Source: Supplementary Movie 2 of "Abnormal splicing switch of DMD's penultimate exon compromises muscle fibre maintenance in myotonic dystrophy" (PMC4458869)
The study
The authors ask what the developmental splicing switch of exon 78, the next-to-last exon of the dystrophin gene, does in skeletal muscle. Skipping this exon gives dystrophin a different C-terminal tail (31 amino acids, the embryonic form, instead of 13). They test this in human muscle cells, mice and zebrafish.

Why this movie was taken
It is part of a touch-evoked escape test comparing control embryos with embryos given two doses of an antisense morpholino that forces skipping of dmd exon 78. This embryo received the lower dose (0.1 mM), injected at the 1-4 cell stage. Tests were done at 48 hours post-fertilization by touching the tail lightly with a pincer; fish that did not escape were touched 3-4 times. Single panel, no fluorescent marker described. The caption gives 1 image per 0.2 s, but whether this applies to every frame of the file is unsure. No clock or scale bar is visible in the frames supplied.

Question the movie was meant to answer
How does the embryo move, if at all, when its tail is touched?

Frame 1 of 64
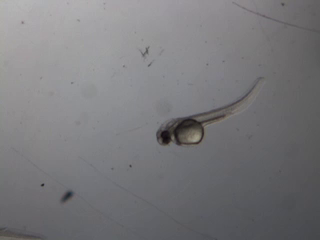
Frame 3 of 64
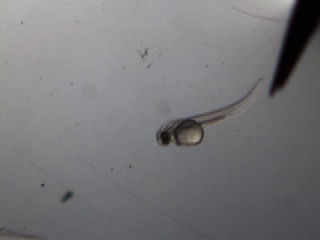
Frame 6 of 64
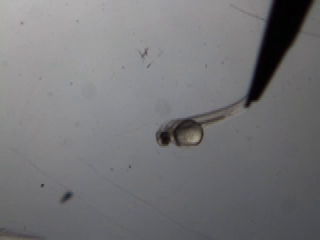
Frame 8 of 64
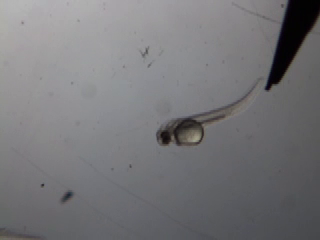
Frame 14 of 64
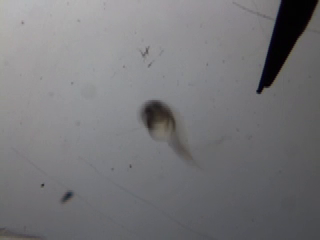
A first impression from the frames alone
The embryo turns toward its back whichever flank faces the viewer, so the screen direction of turning reverses but the body direction does not. Seen: at rest (frames 1-11) the dorsal side is up with the head to one side. The first swing (frames 13-15) carries the head toward that dorsal side. By frames 20-21 the embryo faces the opposite way with the dorsal side again up and the yolk below, so the other flank now faces the viewer. The head then turns in the opposite screen direction, which is again toward the back. The notes record a constant sense only from frame 18 onward and do not use this reversal. Inference: a fixed screen-direction bias from water flow, dish or lighting would not reverse with the flank. A left-right imbalance in muscle or motor command, in a fish lying on its side, should mostly bend it toward or away from the viewer. A dorsoventral bias, such as the bent axis or stronger dorsal than ventral muscle, predicts this pattern. Blur in frames 15-18 hides the roll and the exact turns.

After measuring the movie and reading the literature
Fish loops back-inward; claimed turn reversal is unproven
After one tail touch this one treated zebrafish embryo swims in repeated tight loops with its back on the inside, but the claim that its first turn went the opposite way on screen (and so was also toward its back) is not shown, because the first visible movement goes toward the belly and the next few frames are too far apart to follow.

The claim needs two tests: that the first swing was toward the back, and that turning direction relative to the back holds with either flank up. The first came out against the claim where it could be measured and is undecidable elsewhere; the second therefore has no valid comparison. A second view, high-speed film and further moderate morphants would be needed and are not available.

Frame 13, the first visible movement, takes the head toward the belly: its centroid, steady within 0.1 px over four frames, drops 3.7 px while the trunk rises 4-7 px. On screen this is the same sense as the later loops, not the reverse. It may partly be a sideways bend seen from the flank. After that the head direction jumps by 172, 161 and 123 degrees between scored frames, then by -42. Near half a turn the sign is unknowable, and the embryo is folded, with head and tail on the same side of the yolk in frames 16 and 17. The left-up-right swing is the shortest eye-read path, and does favour the reader, but cannot be secured.

What holds is simpler. At rest the yolk is left of the heading in both frames scored; from frame 18 to 38 it is right of it in 13 of 13, three of them weakly. All seven scored adjacent-frame steps from frame 18 are counter-clockwise, +22 to +96 degrees, with similar poses about every six frames. Two longer gaps, partly off screen, read clockwise by shortest path and are ambiguous. So one embryo, in one bout, loops with its back inside.

The cause is untested. The tail fans in the image plane in frames 21 and 27; if that is the ordinary left-right beat, the fish is seen obliquely and its turns may be to one side rather than toward the back. The severe morphant, with its tail tip hooked toward the back, bends toward the yolk by about 90 degrees at the head. The control leaves straight.

I prefer the dull reading: an escape bend with uncontrolled roll, then circling in a fixed rolled posture by a bent-bodied embryo. Larvae begin to hold a dorsal-up posture only by about five days, and side-floating, curved, circling larvae are known after manganese, with circling also in otolith mutants. Steering by the upturned axis remains possible for the looping phase. Stills of this movie appear in Fig. 2c, and bent morphants in Fig. 2b, but the passages read give only 'disorganized movement' and the supplement has no movement data.

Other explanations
1) True dorsal-ward pitching from the upturned body axis (the reader's idea): about 20%, for the looping phase of this embryo only. For: body and tail curve toward the back at rest, back inside in 13 of 13 scored loop frames. Against: first visible movement ventral; the severe morphant with a dorsal tail hook bends to the yolk side (1 of 1 embryo); the frames are one bout, so one independent case.
2) One-sided left-right muscle or motor bias seen obliquely: a version of the best explanation, not separable from 1 with one view. It needs no reversal.
3) Passive steering by the large yolk on the outer side or the bent tail as rudder: about 10%, untested.
4) Water flow, dish or light bias: about 5%; unlikely for loops with active tail beats, but the reader's argument against it (reversal) is not available.
5) Frame blending: tested, not supported.

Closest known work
Nearest: PMC4213728 (opened at passages): manganese-treated larvae float on their sides, have curved spines and swim in circles spontaneously and after a tap; circling tied to long motor bursts and long tail bends. Same: side posture, curved body, evoked circling. Differs: toxin, older larvae, back-inside not reported in the passages. Left as new: only that in one exon-78 morphant the back was on the inside of the loops.
PMC6531356 (opened at passages): otolith mutants, circling swimming compared with keinstein; no dystrophin.
PMC2717804 (opened, only abstract passages returned): belladonna larvae loop through vision and eye movements; different cause.
PMC10006170 (opened at passages): larvae start to keep dorsal-up posture by 5 dpf, so poor roll control at 48 hpf is expected.
PMC4904276 (opened at passages): physical touch evoked contralateral turns in 8 of 8 larvae.
PMC3882056 (opened at passages): CUG-RNA embryos have impaired touch-evoked swimming; turn direction not in passages.
PMC12180146 (opened at passages): high-speed escape kinematics in dystrophic larvae; no dorsal bias in passages.

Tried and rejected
Automatic back-belly axis from the pale spot in the yolk: not used, as the pale side is often low on screen and may be a lighting effect. Shortest-path unwrapping through f13-18: rejected, steps near 180 deg. Frame blending as cause of double tails: not supported. Counting each loop frame as an independent test: rejected, one bout and one posture. Literature searches found no direct match for a back-inside rule, but they cover only titles and abstracts of open papers.

